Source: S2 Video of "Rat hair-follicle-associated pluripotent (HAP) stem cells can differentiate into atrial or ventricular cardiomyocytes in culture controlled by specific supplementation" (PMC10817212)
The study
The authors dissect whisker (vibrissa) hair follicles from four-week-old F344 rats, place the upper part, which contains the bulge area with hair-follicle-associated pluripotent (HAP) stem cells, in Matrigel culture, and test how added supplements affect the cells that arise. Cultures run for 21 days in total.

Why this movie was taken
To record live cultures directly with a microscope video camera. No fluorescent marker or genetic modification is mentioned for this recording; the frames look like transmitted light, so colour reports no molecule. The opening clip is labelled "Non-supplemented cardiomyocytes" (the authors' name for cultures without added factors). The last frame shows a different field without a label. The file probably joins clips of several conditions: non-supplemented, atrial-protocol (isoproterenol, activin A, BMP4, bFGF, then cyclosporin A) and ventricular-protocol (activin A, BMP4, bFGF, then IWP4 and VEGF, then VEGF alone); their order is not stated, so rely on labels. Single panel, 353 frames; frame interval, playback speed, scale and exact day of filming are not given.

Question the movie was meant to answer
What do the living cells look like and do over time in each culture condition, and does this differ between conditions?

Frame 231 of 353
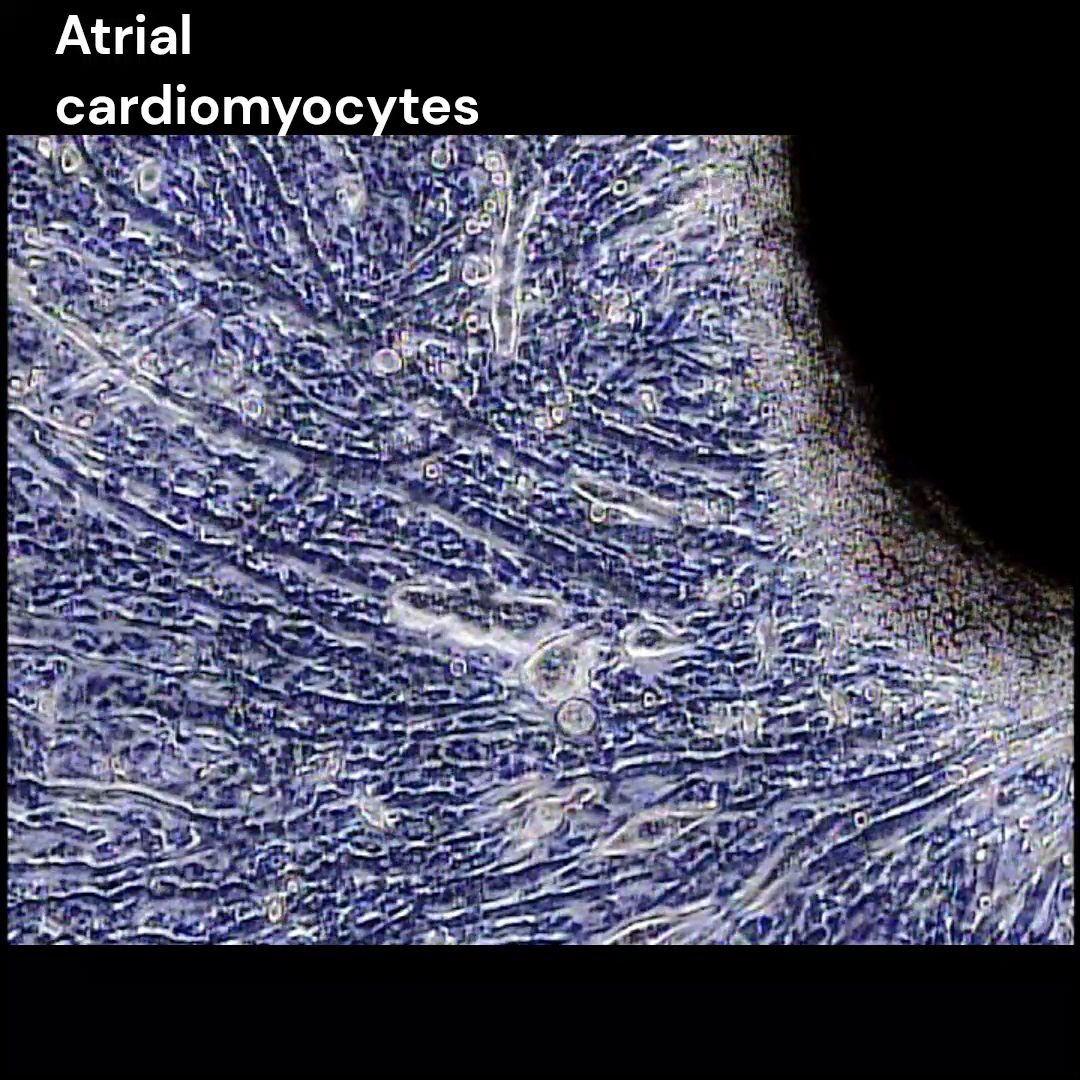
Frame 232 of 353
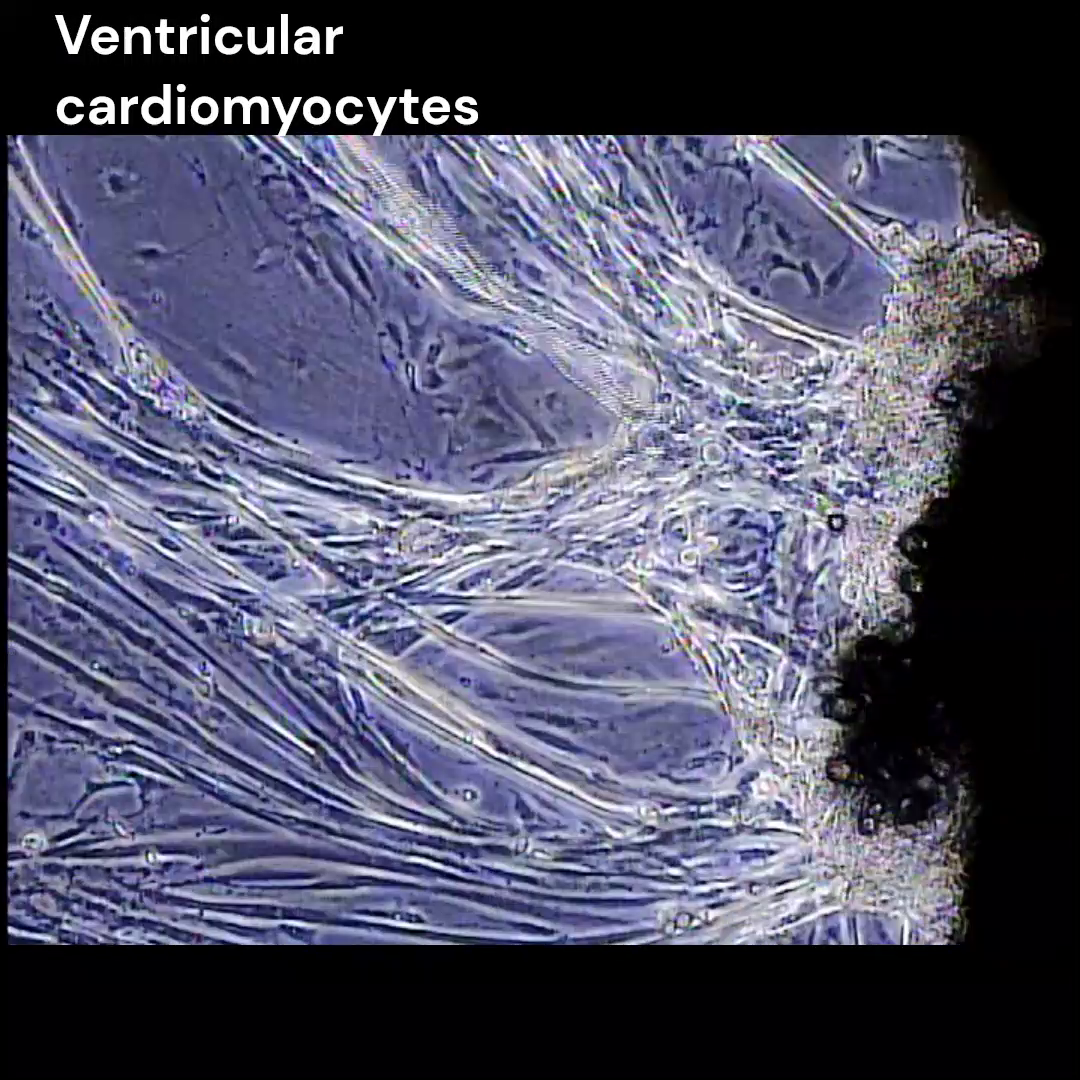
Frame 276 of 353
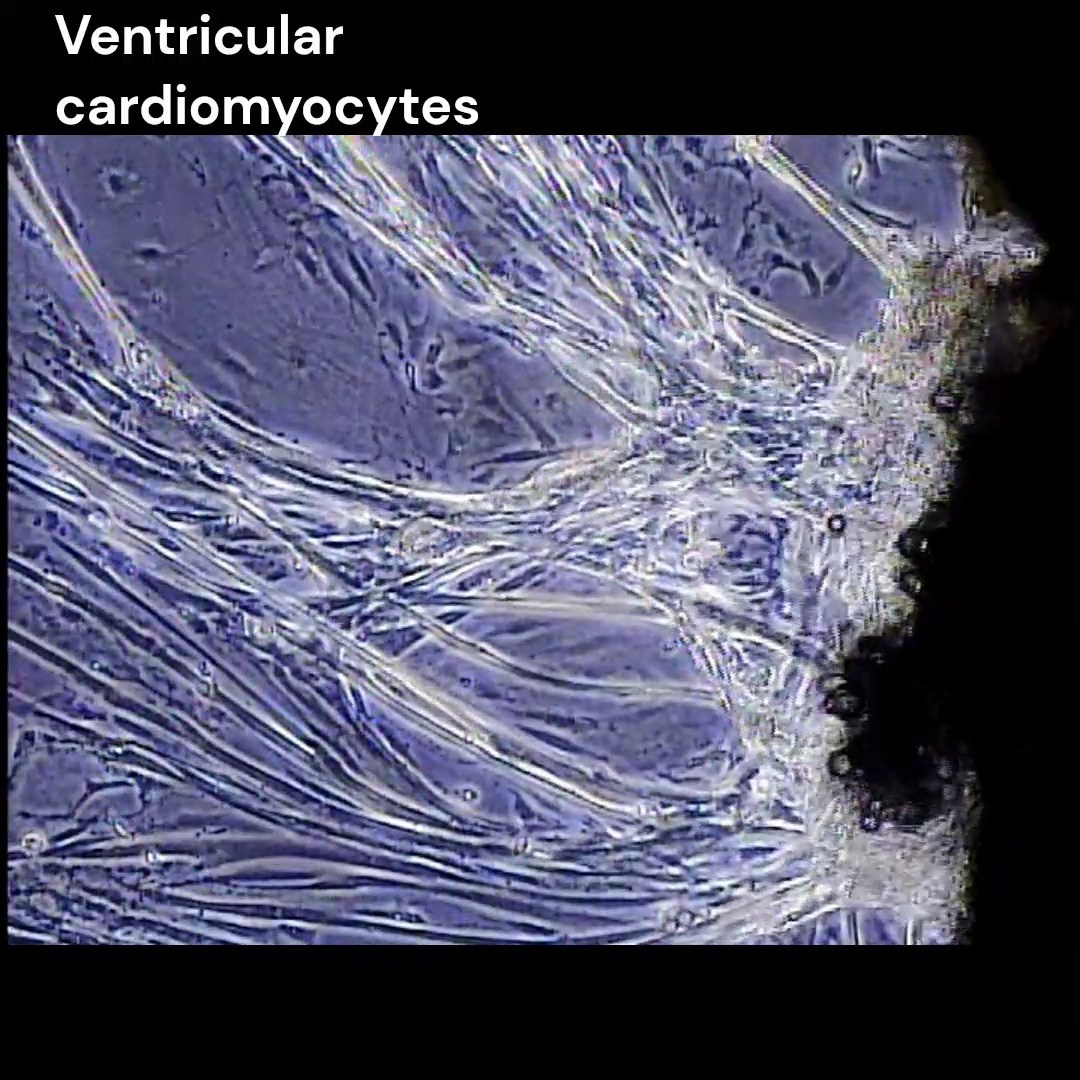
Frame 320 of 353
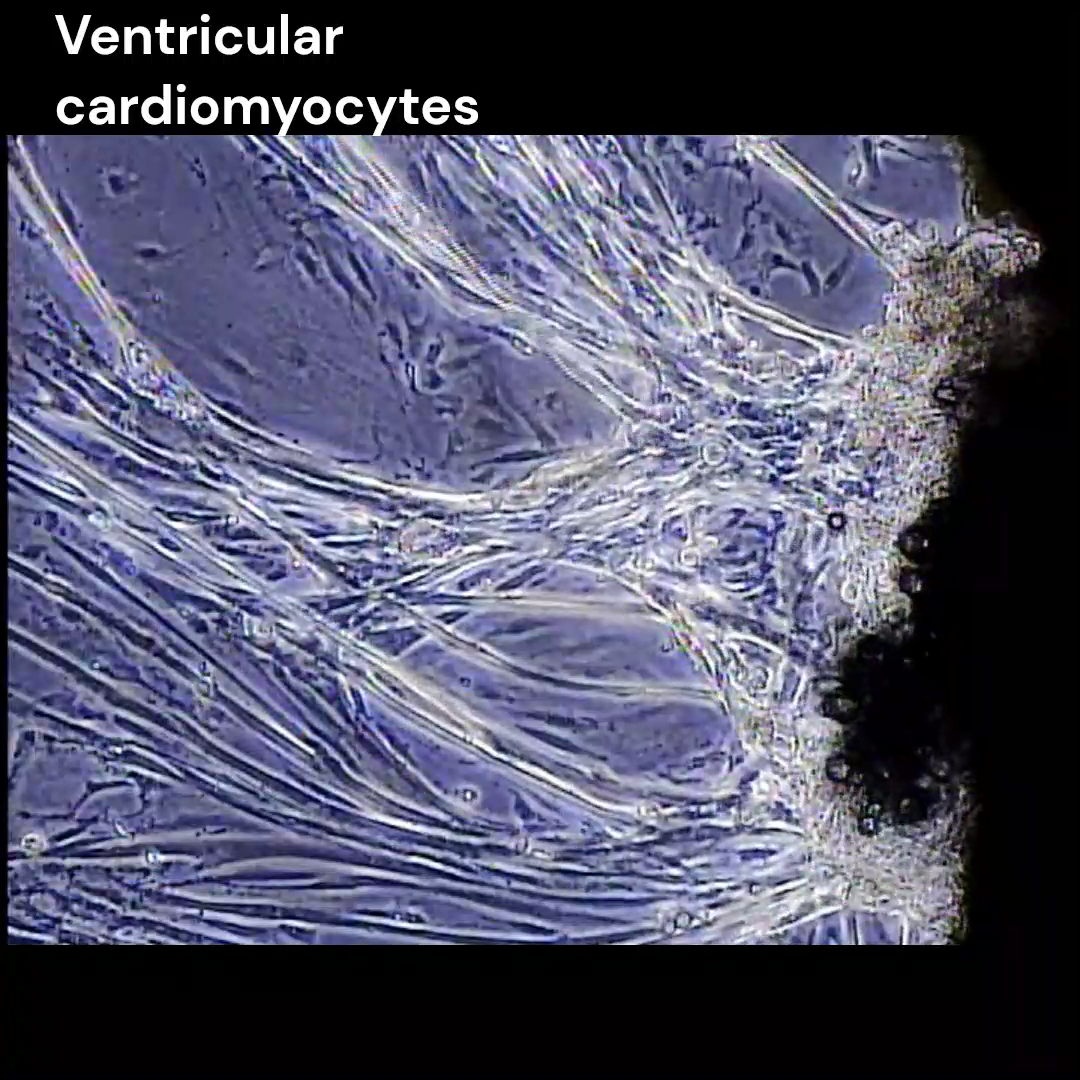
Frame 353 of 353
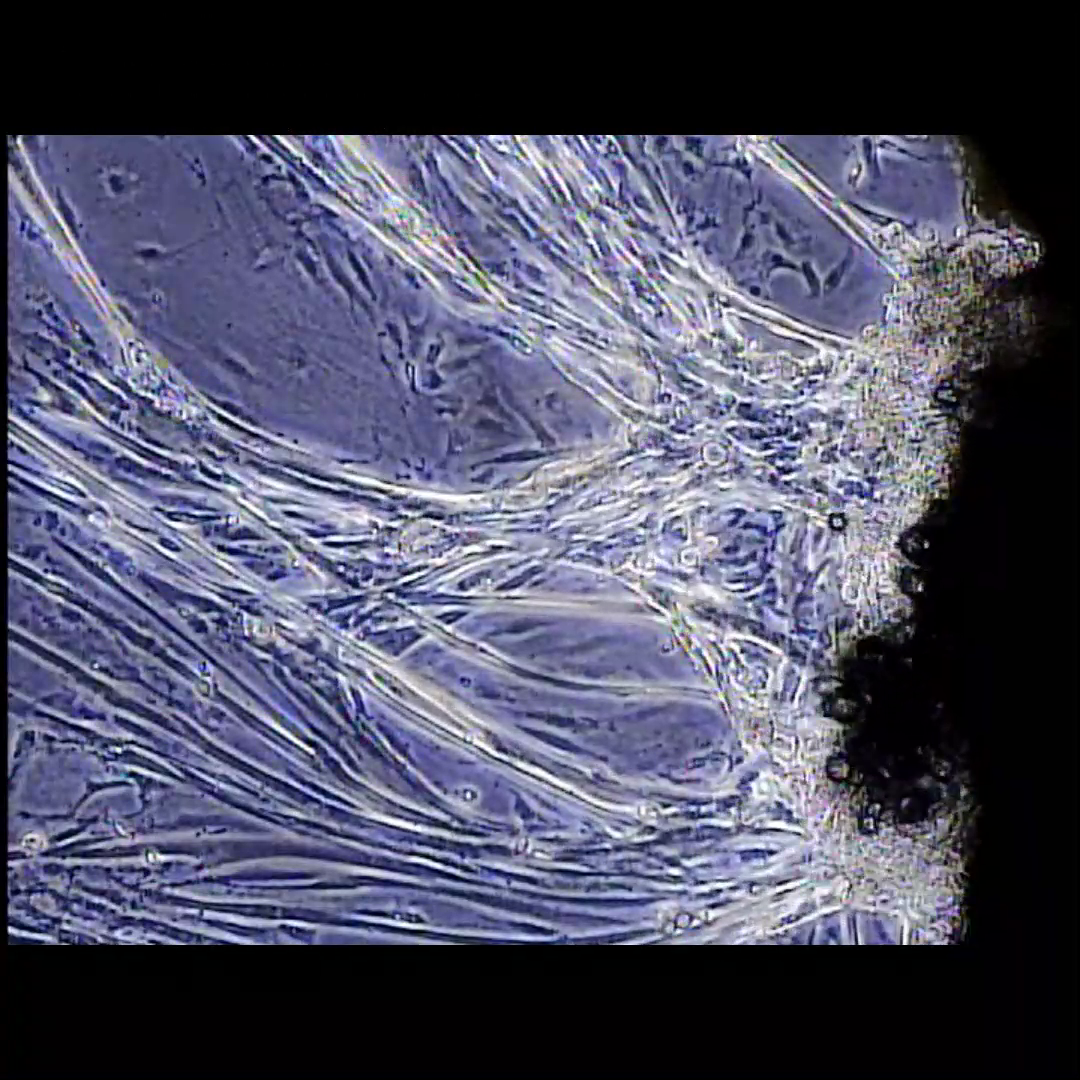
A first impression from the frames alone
The delay between two beating parts shortens and then stalls, as if the margin adopts the cable's rate. Frames: the noted margin beats (238, 250, 263, 276, 290, 303, 315, 327, 339, 351) average about 13 frames apart up to 303 and 12 afterwards. The cable beats (246, 258, 269, 281, 294, 306, 318, 330) average about 12 throughout. The cable's lag behind the margin falls from 8-9 frames to 3-4 and then stays nearly flat. Two independent clocks of constant rate should drift steadily. Here the drift stops when the margin's interval shortens to the cable's. Inference: the two parts interact, and the faster cable may entrain the slower margin even though it contracts a few frames after it in each pair. Caution: timing is good to about one frame, the locked stretch is only a few beats, and the last cable beat, at about 344, may reopen the lag to five frames.

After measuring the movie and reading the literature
Two beating patches drift, then briefly keep step
In one ventricular-protocol culture two neighbouring patches beat at slightly different rates and their delay shrinks, stops shrinking and then widens; this comes at least as much from the faster patch slowing as from the slower one speeding up, so it does not show that one took over the other's rhythm.

The test that matters most came out inconclusive. Nine paired beats in one clip cannot show whether the two parts are coupled: on simulated coupled clocks my test found coupling in only 7-13% of runs. What follows separates what is seen from what is not.

Seen: the ventricular-protocol clip contains two separately beating structures, the explant margin with its hub and an oblique cable running into it. At margin beats the cable is stretched passively; at cable beats it shortens and tugs the hub back.

Sub-frame onsets confirm the first reader's lag sequence. The cable follows the margin by 8.65, 8.12, 6.90, 5.85, 4.67, 3.42, 3.71, 3.21 and 4.49 frames. The lag falls for five steps, flattens, then reopens; early fall and final rise hold in 30 of 30 region pairings.

The explanation offered for it fails. The cable is not a steady 12-frame clock: its intervals run from 11.5 to 13.1. The margin does not step from 13 to 12: it begins at 12.2, lengthens to 13.8, and returns to about 12. Late in the clip the cable slows in 5 of 5 regions and the margin quickens in 6 of 6. The cable contributes 0.82 and the margin 0.58 of the 1.4-frame-per-beat change in drift. In the last compared interval the margin is the faster part in 30 of 30 pairings. A captured margin would settle at the cable's interval.

Evidence against my preferred reading of wandering, unlocked foci: the turn is somewhat larger than shuffled independent clocks give (p 0.055 one-sided, 0.10 two-sided; as low as 0.01-0.025 with a narrower breakpoint), though the pattern was chosen after being seen. Against coupling: no phase dependence of the margin interval was found (p 0.26), with the same small sample. Weak two-way coupling stays open at about 0.3.

The margin beat near frame 302 is unusually broad in 5 of 5 regions. If this is one inserted frame, correcting it alters only one lag and the turn remains. The atrial clip is regular to 0.15 frame.

The other movie has no comparable pair. The paper uses this movie only to say that cells beat, calls the cells a syncytium and plots one 2-s ventricular calcium trace. Changing synchrony between paired heart fragments or networks is well documented.

Verdict: a real, unreported lag curve in one culture; 'margin adopts the cable's rate' is not supported; coupling is undecided.

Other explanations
1. Weak two-way interaction, electrotonic or by stretch, shifting both clocks as they come close. For: drift stops at about 3.3 frames; both intervals change in the right direction (5 of 5 and 6 of 6 regions); each contraction visibly displaces the other's tissue; borderline p values. Against: no phase-response relation detected in 9 intervals; the lag reopens. The test has 13% power for the two-way case simulated. About 0.30.

2. One-way capture: the margin adopts the faster cable's rate. For: the margin shortens from 13.8 to about 12. Against: the margin already ran at 12.2 at the start; the cable itself slows; in the last compared interval the margin is the faster in 30 of 30 region pairs. About 0.06.

3. Time-base slip or edited frames as sole cause. For: the broad beat near 302 in 5 of 5 regions, interlace combing, edited footage. Against: no near-identical frames (frames 302-303 differ by 3.25 grey levels, against about 1.2 in quiet frames); regular atrial clip; correcting for one inserted frame leaves the turn in place and makes it sharper. About 0.05.

4. Mechanical mixing biasing onset times when beats overlap. It could shift cable onsets by tenths of a frame; the turn is seen in all 30 region pairs, including regions far from the cable. About 0.04.

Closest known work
Nearest: PMC7552607 (opened passages): paired chick heart fragments go through partial synchrony before 1:1 locking; ventricular pairs exchange the pacemaker role; synchrony can be lost and regained; motion itself contributes for atria. Same: two beating tissue pieces with a changing phase relation. Differs: recordings over about 40 h, demonstrated locking.

PMC3123623 (opened passages): two cardiomyocyte networks joined by a fibroblast synchronise, sometimes lose synchrony for under 30 beats, and recover. Differs: controlled chip, primary cells, many beats.

PMC8178324 (opened passages): joined clusters synchronise to an interval longer than either alone; contradicts simple capture by the faster.

PMC517946 (opened passages): two independently beating rat myocytes synchronise 90 min after contact, one pausing first.

PMC5684290 (abstract only): the more stable rather than the faster cell leads, in silico. PMC5797104 (abstract only): mechanical entrainment theory.

Left as new: only that two rhythms with a non-monotonic lag occur in one hair-follicle-derived culture; searches for such cultures found no measurement of two rhythms.

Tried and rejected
Whole-field principal components of raw flow: swamped by flow blow-ups in the dark explant; clipped version kept. Flow in margin_mid, margin_up and the black bead fails at frame 239; regions dropped. A first S1 flow analysis returned nothing, replaced by intensity change. Phase-response fit of margin interval: not significant. Test for a slope change against shuffled clocks: p 0.10 two-sided, and only 7-13% power on simulated coupling, so inconclusive. Repeated-frame search in the ventricular clip: no near-identical frames. Intervals could not be converted to seconds because frame rate and playback speed are not given.

